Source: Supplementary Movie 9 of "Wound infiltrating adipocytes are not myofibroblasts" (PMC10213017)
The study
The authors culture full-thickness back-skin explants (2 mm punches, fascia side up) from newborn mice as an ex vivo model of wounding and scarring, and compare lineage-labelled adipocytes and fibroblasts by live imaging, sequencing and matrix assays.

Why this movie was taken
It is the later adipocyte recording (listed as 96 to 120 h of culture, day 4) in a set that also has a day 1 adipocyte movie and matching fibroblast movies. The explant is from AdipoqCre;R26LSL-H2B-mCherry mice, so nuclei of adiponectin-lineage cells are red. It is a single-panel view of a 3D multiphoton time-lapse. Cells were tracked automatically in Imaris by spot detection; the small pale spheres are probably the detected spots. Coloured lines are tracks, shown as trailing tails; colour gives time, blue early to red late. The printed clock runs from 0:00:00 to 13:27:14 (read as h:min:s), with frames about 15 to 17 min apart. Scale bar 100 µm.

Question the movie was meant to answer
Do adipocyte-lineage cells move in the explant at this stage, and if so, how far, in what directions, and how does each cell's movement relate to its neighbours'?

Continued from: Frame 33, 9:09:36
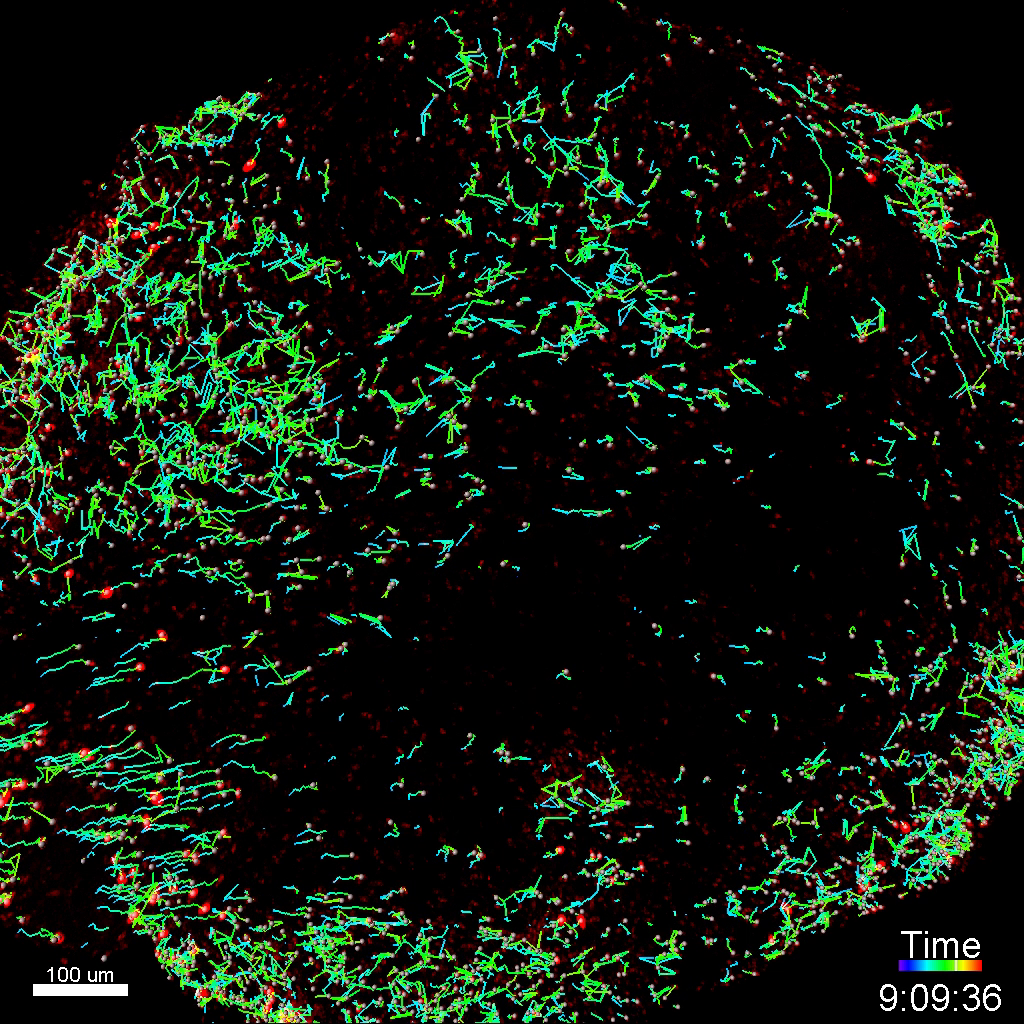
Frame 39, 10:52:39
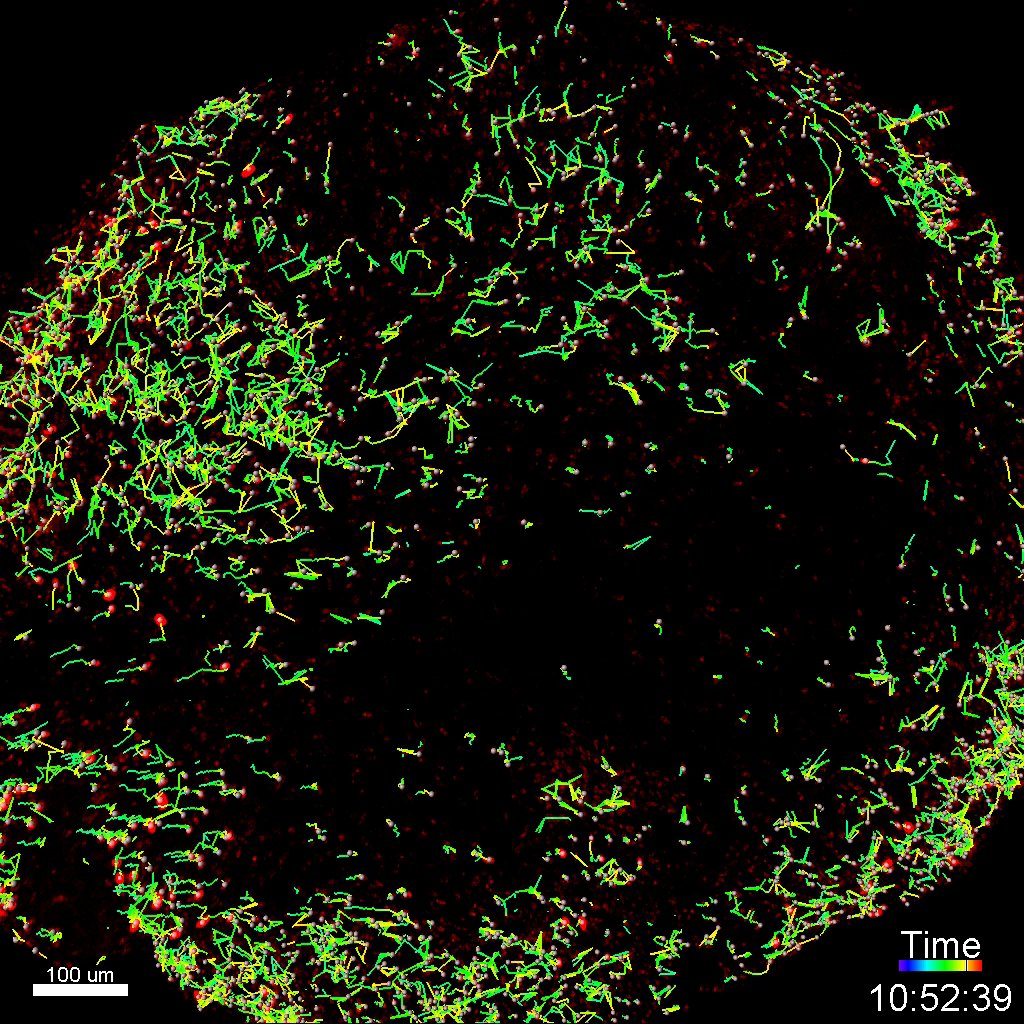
Collective contraction has almost stopped, and single-cell movement now stands out. Adiponectin-lineage nuclei on the lower crowded flank gain only about 4 µm in 103 minutes. Those on the opposite flank shift 2 to 3 µm the same way, there away from the centre, so much of this advance is probably whole-explant drift. Matrix tension is probably near balance with resistance, although weaker fibroblast pulling would look the same.

Near the upper opposite flank, nuclei travel on curved, crossing paths toward the centre. The first migrant gains a further 20 µm or so by 10:18, a second covers about 40 µm, and a third leaves the same starting group after 9:44 and covers about 40 µm in just over an hour. Their positions advance frame by frame and the first and third nuclei are clear under their spots, so linking errors do not explain the arcs. Nuclei beside the route barely move, so these cells are probably crawling, perhaps along a shared fibre or vessel that the movie does not show.

On the crowded flank, last interval's climber now gains only about 8 µm. A different bright nucleus, about 100 µm deeper in, rests for the first hour and then climbs about 14 µm in the last 34 minutes, across the shared drift. Migration is plausible, though local release of matrix could carry it. Mixed directions in the dense upper flank remain unreliable.

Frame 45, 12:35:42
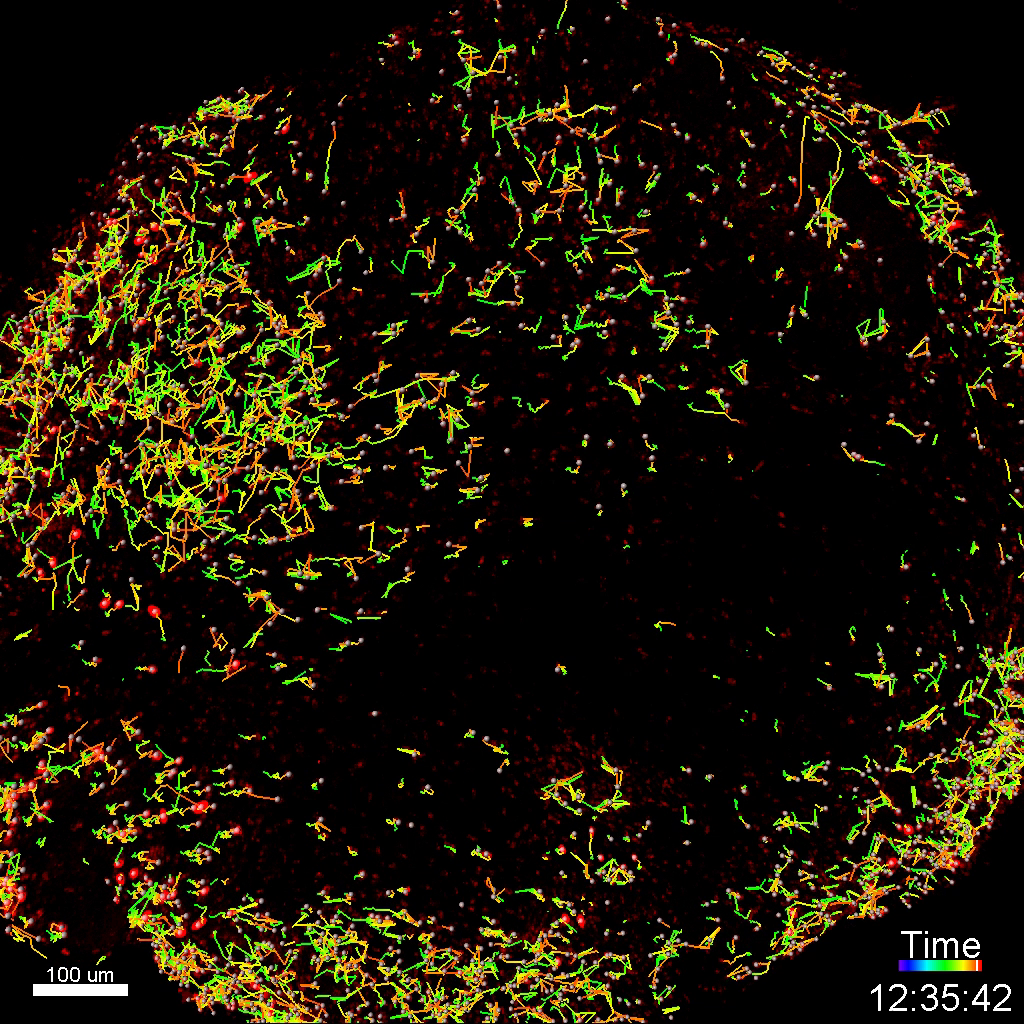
The collective haul has all but stopped, and single-cell and small local movements dominate. Adiponectin-lineage nuclei at the front of the lower crowded flank typically advance about 6 µm or less in 103 minutes, and the long parallel trails there have mostly expired, leaving short, mixed ones. Matrix tension is probably near balance.

At the lower border of the dense upper flank, the first climber, nearly at rest until about 11:44, climbs again by roughly 30 µm, about half of it in 17 minutes. One or two weaker nuclei beside it also climb, while the second climber gains about 10 µm and a bright neighbour between them sinks about 8 µm. This stop-and-go strengthens the case for migration, and opposed movement over such short distances rules out whole-explant drift. The companions also fit a small strip of matrix recoiling or being pulled upward.

Near the curved paths described last time, another dim nucleus travels about 75 µm toward the centre on a nearly straight line, in successive steps of about 7 to 20 µm. Its spot passes through intermediate positions in every frame, so it is unlikely to be one linking error, although its nucleus is faint. With the earlier migrants, it suggests that adipocyte-lineage cells leave this group one after another and move individually, while nuclei around them stay put.

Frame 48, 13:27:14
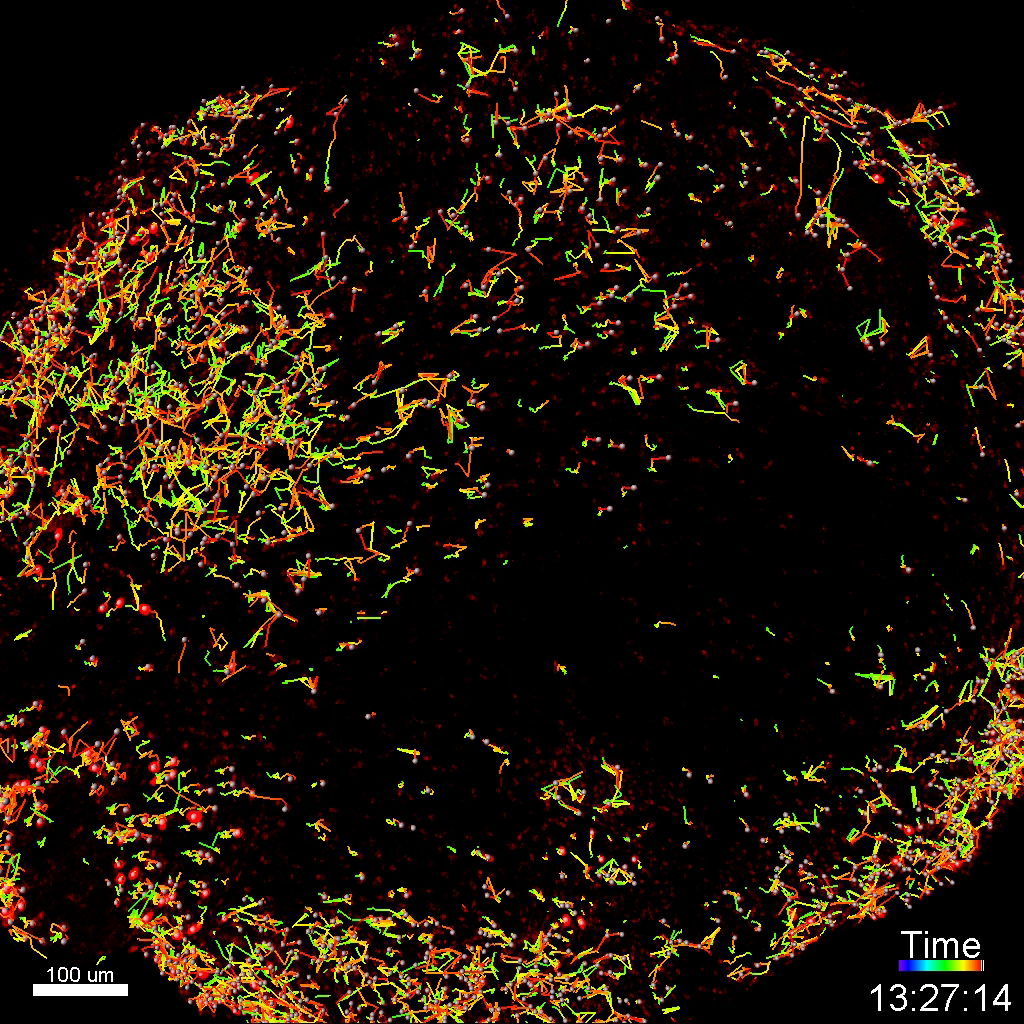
The inward haul has ended, and part of the crowded flank now slackens slightly. In the upper part of its lower group, many adiponectin-lineage nuclei slip back outward by about 5 to 9 µm, and one or two bright ones also drop by about 12 µm, while nuclei deeper in that group shift only a few micrometres. Marked cells on the opposite flank and lower margin barely move, so this is not whole-explant drift. Elastic recoil as tension eases would send tissue back the way it came and is likely, though cells tugging on the matrix below could look similar.

At the lower border of the dense upper flank, another bright nucleus climbs nearly 30 µm while a neighbour within about 20 µm shifts far less. The first climber's nucleus loses its spot, but a similar nucleus lies about 20 µm farther up. The second climber instead moves about 8 µm outward. Near the upper opposite flank, the third migrant, which had paused, resumes and covers about 30 µm toward the centre.

Overall, the movie shows early collective transport that runs down, with individual cells moving through nearly still tissue in its second half. It cannot show whether adipocyte-lineage cells generated the collective force.

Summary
Adiponectin-lineage cells sit in a connected bed of fascia, fat and matrix, so tension in that bed can carry many nuclei together. From 0:00 to 2:51, marked cells on most sides converged toward the middle of the explant. They kept their order on near-parallel paths, moving fastest on the crowded flank and slowing on every side. From about 2:51 to 7:26 most regions nearly stopped, but the lower crowded flank kept being hauled inward in uneven steps, shearing and compacting as it went. By 9:09 this haul was nearly spent, and at 13:27 part of that flank slipped back outward, as if tension had eased. From about 5:26, single nuclei travelled through nearly still tissue. Contraction by fascia fibroblasts, which do this in other explants (PMC7648088), is a likely engine for the collective phase. Relaxation after mounting probably added to its start, because the day 1 adipocyte and day 4 fibroblast recordings also begin fastest. Neither force nor fibroblasts were visible here.

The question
Yes, adipocyte-lineage cells move at this stage, in two ways. First, the 2:51 frame shows inward paths of tens of micrometres from most sides, and the 6:17 frame shows trails of about 100 µm on the lower crowded flank; neighbours travel in parallel, so this is regional and collective. Second, near the upper opposite flank a nucleus covers nearly 100 µm in about four hours, at roughly 0.4 µm/min, and others follow on curved or straight paths of about 40 to 90 µm, while nuclei beside them barely shift. These are best read as individual migration. Such cells are few among those that could be followed, and tracking in dense regions is unreliable. Who generates the collective pull remains open. The clock also covers only 13.5 h of the listed 24 h.

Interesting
First, several nuclei leave one small group near the upper opposite flank in turn and head toward the centre. They may share a fibre or vessel as a track. In the study's membrane-labelled day 4 explant, lineage cells are elongated, branched and change shape, which fits crawling. I am fairly sure of the movement but unsure of the guide; imaging collagen, vessels and cell outlines together would test it.

Second, bright nuclei climb intermittently on one side of a sparse gap in the crowded flank, while nuclei on the other side later slip outward. This could be matrix parting or true migration. My confidence is low to moderate; tracking nuclei against photobleached matrix marks, then cutting the gap with a laser, would test it.

Third, a rounded, nearly empty pocket lies in the outer lower flank from about 6:18 onward. Both its borders move inward together and it narrows slightly later, so it was mostly carried in from beyond the imaged edge and probably did not tear open in view. What it contains is unknown; collagen second-harmonic imaging and depth sections would show whether it is unlabelled tissue, a fold or a hole.

